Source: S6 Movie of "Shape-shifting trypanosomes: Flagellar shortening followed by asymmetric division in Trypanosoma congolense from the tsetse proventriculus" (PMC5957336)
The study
The authors follow Trypanosoma congolense savannah, a livestock parasite carried by tsetse flies, as it passes from the proventriculus (the valve between foregut and midgut) to the mouthparts. This step is hard to see inside the fly, so they mostly release trypanosomes from dissected proventriculi and film or fix them on glass coverslips in culture medium.

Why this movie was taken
It is the comparison with material from the fly. It shows live trypanosomes from a tsetse proboscis, including a dividing cell, rather than proventricular cells developed in culture. It is a single panel of 23 frames, greyscale-looking transmitted light; the bright halos suggest phase contrast, but the imaging mode is not stated for this movie. No fluorescent marker is shown. The strain, frame interval, total duration and scale are not given, and no clock or scale bar is visible in the first and last frames.

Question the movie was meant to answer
What do the shape, arrangement and movement of a dividing trypanosome from the proboscis look like, and how do they compare with those of dividing cells in culture?

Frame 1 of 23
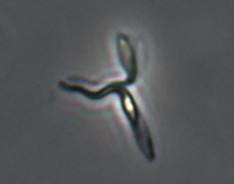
This is *Trypanosoma congolense* from the tsetse mouthparts, where, from other work, epimastigotes fix themselves to the proboscis lining by the flagellum, multiply, and give rise to the metacyclic forms infective to livestock. Each trypanosome is held in shape by a microtubule corset beneath its membrane, and a single flagellum, attached along the body, drives movement. Before dividing, it must build a second flagellum and duplicate its kinetoplast and nucleus. In well-studied African trypanosomes, a furrow then runs lengthwise from the anterior end, usually leaving the daughters joined last at their posterior ends. The comparison asks whether a fly-derived divider resembles the cultured ones in daughter size, arrangement and beating.

Here the trypanosome appears well into division: two broader bodies diverge from a slender, sinuous portion, making a Y. The bodies look unequal, the longer one containing a strongly refractile region, but tilt or focus could exaggerate this. The slender portion may be a drawn-out anterior end with one or both flagella lying together; neither nuclei nor kinetoplasts can be identified, so polarity remains a guess. Two overlapping or entangled cells are also possible. Its curves fit a flagellar wave, but one frame cannot show beating, surface attachment or furrow progress.

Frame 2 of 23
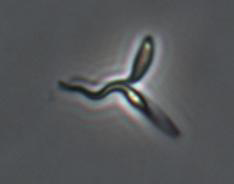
The dividing trypanosome bends where its two bodies meet. Both swing away from the slender portion and toward each other, narrowing the angle between them from nearly a straight line to roughly 110 degrees. Each body stays largely stiff, as expected of its microtubule corset, so the flexing is concentrated near the junction. Flagellar bending is the probable motor, but passive recoil or rolling of the joined pair could contribute.

The slender portion barely changes position or shape, which weakens the idea that its curves are a wave travelling over this interval, unless the frames happen to catch the same phase of the beat. It may be held against the glass or simply be quiet. It now looks like two strands lying side by side, one leading into each body, which favours paired anterior ends or flagella, though two entangled cells would look similar. The junction has not clearly moved, so this is movement rather than visible furrow progress.

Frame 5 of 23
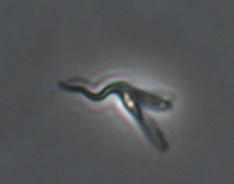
The shorter body swings about its base through roughly 90 degrees, toward the longer one. It holds almost still at first, then makes nearly the whole sweep by the latest frame. The longer body turns slightly the same way, and the angle between them closes to about 35 degrees. The strand entering the shorter body used to turn sharply upward and now arches smoothly over into it. This reversed bend is what an active flagellum along that body could produce, though passive swinging is possible. The tip and its refractile granule now appear twice, a few degrees apart, so the body is probably still moving while the image is taken; this gives no sign that it has rolled.

The slender portion keeps the same curves and position throughout, making a coincidence of beat phase unlikely. It is probably held to the glass, with the free bodies pivoting from it. Their broad ends are clearly separate. If those are posterior ends, this differs from the usual arrangement in which daughters are joined last at that pole. No furrow progress is visible, and two entangled cells remain possible.

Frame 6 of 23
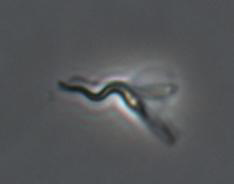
The shorter body reverses its swing, rotating back about its base by roughly 20 degrees, while the longer one follows by less than 10, so the angle between them reopens to about 45–50 degrees. Closing followed by reopening points to flexing at the base rather than division pulling the daughters together.

The shorter body turns pale, and faint extra contours lie farther round in the direction of its swing, while the slender portion stays sharp and in place. It is therefore probably rocking fast enough to occupy more than one position within a single image, which favours an oscillating flagellum over slow drift or a single elastic recoil. Some tilt out of focus may add to the pallor. The pivoting fits a cell held only near the slender portion.

With the shorter body faint, both dark lines run from the slender portion around the refractile region of the longer body. They may be that cell's two edges, so my reading of one strand per body is less secure. A thin filament lies along one side only of the slender end, which fits a flagellum better than a phase fringe, but its origin is unclear. No furrow progress is visible.

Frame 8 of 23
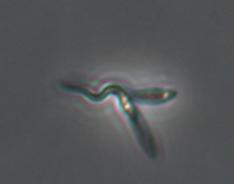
The shorter trypanosome body rocks, then steadies. Midway through this interval it is still pale, with a second outline of its blunt end about 15–20 degrees farther from the longer body; then it becomes a single crisp shape on nearly the same heading as before. That second outline matches neither the frame before nor the one after, so it is not a leftover image. The body probably moved through it during one exposure, as expected of rapid flagellar beating, and tipping out of focus is no longer needed to explain its paleness.

The longer body swings away from its partner by about 15–20 degrees, mostly in the latest frame after a near pause, so the angle between them opens to about 60–65 degrees. The two bodies can therefore move separately, perhaps each under its own flagellum, although a bend at the shared base would look similar. The slender end blurs as the shorter body sharpens, which fits a change of focus; the thin filament is lost at the same time, so its disappearance says little about what it is.

The slender portion keeps its curves and runs smoothly into the longer body, while the shorter one joins beside the refractile region. This favours a short daughter branching from a longer one, but two touching cells remain possible. No furrow progress is visible.

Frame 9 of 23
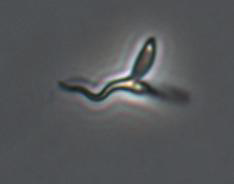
The paired trypanosomes now swing back together in a single frame interval. The longer body turns by about 50 degrees and the shorter by about 65 in the same direction, widening the angle between them to roughly 75–80 degrees. The slender portion's arch nearest the junction flattens at the same time, while its outer bends and tip hardly move. Unbending of this shared segment would carry both bodies together, with a smaller extra flex at the shorter body's base. A flagellar beat probably drives it, though elastic recoil is possible. My earlier view of the whole slender portion as still is therefore too broad: only its outer part seems held.

The longer body's free end blurs while the rest is sharp, so it has probably tipped out of the focal plane, although motion may add blur. One edge of the slender portion now runs into the shorter body, whose narrow base stays against the refractile region through the swing. This favours joined daughters over loosely touching cells, but does not exclude firm adhesion. No furrow progress is visible.

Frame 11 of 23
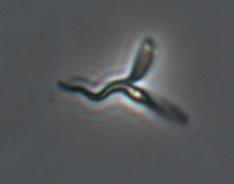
The longer body swings away from its partner by about 15 degrees after a near pause, while the shorter one turns only a few degrees the other way, so their angle opens from about 80 to roughly 100 degrees. The arch nearest the junction curves again as the longer body swings, reversing the earlier flattening. This supports bending of the shared segment, perhaps by intermittent flagellar beating, though elastic recoil could contribute. The outer slender portion stays put, as expected if it is held to the glass.

The shorter body no longer rests against the refractile region: a clear wedge separates them, and its base meets the crest of the arch. My earlier claim of steady contact there was too strong; the connection probably lies nearer the slender end. Bending could expose this cleft, so it does not show furrow progress. The faint filament beside the slender tip is visible again and motionless, perhaps a flagellum held to the glass, although a phase fringe could look similar.

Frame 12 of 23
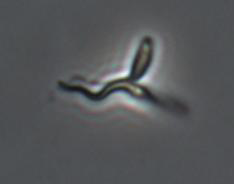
The paired trypanosomes move little in the plane of view here, and most of the change is probably tilting or rolling. The longer body swings back toward its partner by only about 5–10 degrees while the shorter one keeps its heading, so their angle closes only slightly. The longer body's distal half fades further and its refractile region dims, while the shorter body becomes crisp and slimmer, with its granule now looking like a streak. Opposite changes in the two bodies are hard to explain by a single focus shift unless they lie at different heights, so the pair is probably flexing in three dimensions, driven by weak flagellar bending or passive drift.

The arch and outer slender portion keep their curves, still consistent with attachment to the glass. The shorter body still meets the arch near its crest, which supports the revised junction position. The thin filament persists in place, but its identity remains unclear. No furrow progress is visible.

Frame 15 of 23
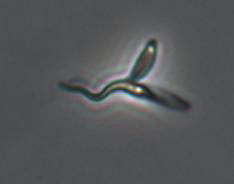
The trypanosome pair is nearly quiet. The shorter body leans about 5–10 degrees toward the longer one, which swings a few degrees back at the end, so the angle between them closes only modestly. Gentle flagellar bending or passive drift could do this.

The larger change is probably one of focus. The longer body fades further, then abruptly regains its outline and blunt end as granules brighten in both cells and even the held slender portion changes contrast. The longer body therefore probably lies at a different height from the slender portion, as expected if its free end projects from the glass. The opposite contrast changes I attributed mostly to tilting or rolling may thus owe much to focus.

The refractile region now resolves into adjoining bright granules, perhaps acidocalcisomes or lipid droplets, where the arch meets the longer body. The shorter body still meets the arch near its crest, and no furrow progress is visible. The filament fades with the focus change, so it could be a flagellum at another height or a phase fringe.

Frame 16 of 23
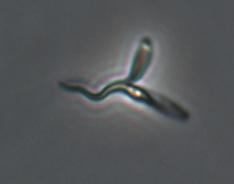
The trypanosome pair splays open. The longer body swings about 10 degrees away from its partner while the shorter one swings back by a similar amount, reversing its recent lean, so the angle between them widens from about 80 to roughly 100 degrees. Because the two turn in opposite directions, drift of the whole pair or flow pushing both one way cannot explain it. Bending must occur near their junction, probably from separate flagellar forces on each body, though elastic recoil of the shared base would also fit.

The bright granules follow the longer body's turn as the arch bends down more steeply into it, while the outer slender portion and its tip stay fixed, as expected if that end is held. The shorter body's granule spreads into a paler band, suggesting a slight roll or tilt. Its narrow base remains at the arch crest, so the wider gap reflects splaying, and no furrow progress is visible.

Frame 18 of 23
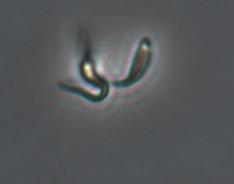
The longer trypanosome bends forcefully: after a near pause, its body swings about 130 degrees in one frame interval and folds the former arch into a hairpin, followed by an opposite bend near the granules. Successive opposite bends are hard to explain by recoil or drift, so an active flagellar wave, working against the held slender end, is the likely cause. Its sweep crosses the shorter body's direction and its far half blurs, so it probably passed at a different height.

The shorter body's free end barely moves, but its base now extends as a curved, tapered tail reaching the outside of the hairpin. The slender portion therefore belongs mainly to the longer cell, and my "shared segment" and paired-strand readings were probably wrong. The tail may have been drawn out by a thin remaining link, or merely uncovered where it lay against the longer cell. Only a faint junction remains, so late-stage division, separation or contact between two cells are all possible.

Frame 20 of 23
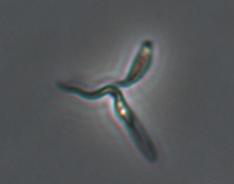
The longer trypanosome holds its hairpin with little change, then reverses it in one frame interval: its body swings back by roughly 150 degrees and an arch reappears, while the tip of the slender end stays in place. The arch does not return to its old place: its crest now lies closer to the held end, and the outer bend beside it is shallower, so only the outermost part is truly fixed and the flexible stretch reaches farther out than before. Holding and then releasing the fold suggests that flagellar force kept it bent. The return could be a reverse beat or elastic recovery of the microtubule corset. Its distal half is sharper than in the hairpin but still soft.

The shorter body barely turns, and the end of its tapered tail stays almost where it was while the longer cell sweeps past and the new arch comes to lie against it. A tail simply stuck to the moving arch should have been dragged, so its anchor is probably the still outer part of the slender portion, or the glass. The tail's end seems to lie along the arch, which makes uncovering likelier than stretching in the earlier swing. A faint line continues from it beside the slender portion, perhaps the shorter cell's flagellum or a phase fringe. Separation is not visible.

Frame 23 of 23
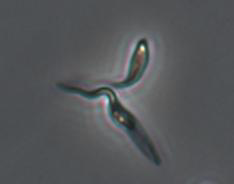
The longer trypanosome probably rolls about its long axis and tightens its arch. In the first frame interval its granules shift from a central line to one side, dark cytoplasm shows beside them, and its tip sharpens and tapers; it then holds still. Torsion from a flagellum attached along the body could do this, though refocusing may contribute. The shorter body leans about 5 degrees toward its partner, then swings back 10–15 degrees while the longer one is quiet, suggesting its own flagellar drive or elastic recoil. Its briefly doubled tip is two blended exposures, not splitting.

A pale gap now separates the shorter cell's tail from the arch, so the crest is probably not the junction, as I had suggested. Any link must lie farther along the slender portion, perhaps through the faint filament, although a phase halo could hide contact. The movie ends with unequal, splayed bodies still close together at their narrow ends. This fits late, unequal division, but neither a furrow nor separation was seen, and two adhering cells remain possible.

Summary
In the tsetse mouthparts, *T. congolense* attaches by its flagellum through hemidesmosomes and multiplies (PMC3384477). A microtubule corset keeps each cell stiff, and flagellar beating bends it. From frame 1, a longer and a shorter cell lie together in a Y, with blunt ends free. The slender portion belongs mainly to the longer cell, and its tip stays in place throughout, probably held to the glass. The free bodies pivot from it: the angle between them closes by frame 5, the shorter body then rocks fast enough to appear in two places in one image (frames 5–7), both swing together in frames 8–9, and they splay by frame 11 and again in frames 15–16. Quiet intervals separate these movements. By frame 18 the longer cell has folded into a hairpin, which it holds and then reverses by frame 20; active flagellar bending is the likeliest cause. The new arch lies closer to the held tip. The shorter cell's tapered tail is now exposed, and its end hardly moves while the longer cell sweeps past. By frame 23 a pale gap separates tail and arch, but the narrow ends remain close. No furrow progress or separation was seen. No clock is shown, so times are frame numbers only.

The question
The movie answers partly. If this is the dividing cell, its daughters are unequal: one long, with a sinuous slender extension, the other short and club-shaped with a tapered tail, a little under half the longer cell's length (frame 23). The paper's film of division in culture (S5 movie) shows the same plan: a long cell with a slender end, and a daughter about half its length hanging by its narrow end with its blunt end free and rocking. Two differences stand out. The cultured cell's slender end sweeps widely, whereas here it is held; and the cultured daughter is much more refractile. With one example of each, these may be differences between individual cells. Division itself is not demonstrated: nuclei, kinetoplasts and flagella cannot be read. Similar very long and very short pairs from the proboscis have been read either as asymmetric division or as two interacting epimastigotes (PMC10765672).

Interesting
1. The slender tip stays fixed through both violent swings (frames 16–20). Mouthpart forms may divide while anchored, keeping daughters in the proboscis, although attachment is not required for epimastigotes to divide in culture (PMC3384477). Fixation is fairly certain; flagellar attachment is a guess. Gentle flow, then electron microscopy of the contact for attachment plaques, would test it.

2. The narrow ends stay close while the blunt ends are free. The blunt ends are probably posterior: proboscis epimastigotes often have long, rigid or blunt, truncated posteriors (PMC3384477), and the paper describes a blunt posterior in the cultured cells. A last link near the shorter cell's anterior end would differ from *T. brucei*, where the final bridge involves a posterior end (PMC4159584). The link might be flagellar, or the tail might be held to the glass. Confidence is low. Label the flagellum, kinetoplast and nucleus, and film through to separation.

3. Bright granules lie near the middle of the longer cell, where the slender portion widens, but near the free tip of the shorter one (frames 11, 16 and 23). Daughters may inherit organelles unequally or already differ in developmental form. The difference in position is clear, its meaning uncertain. Acidocalcisome and lipid dyes, with stage markers, in many dividing pairs would test this.

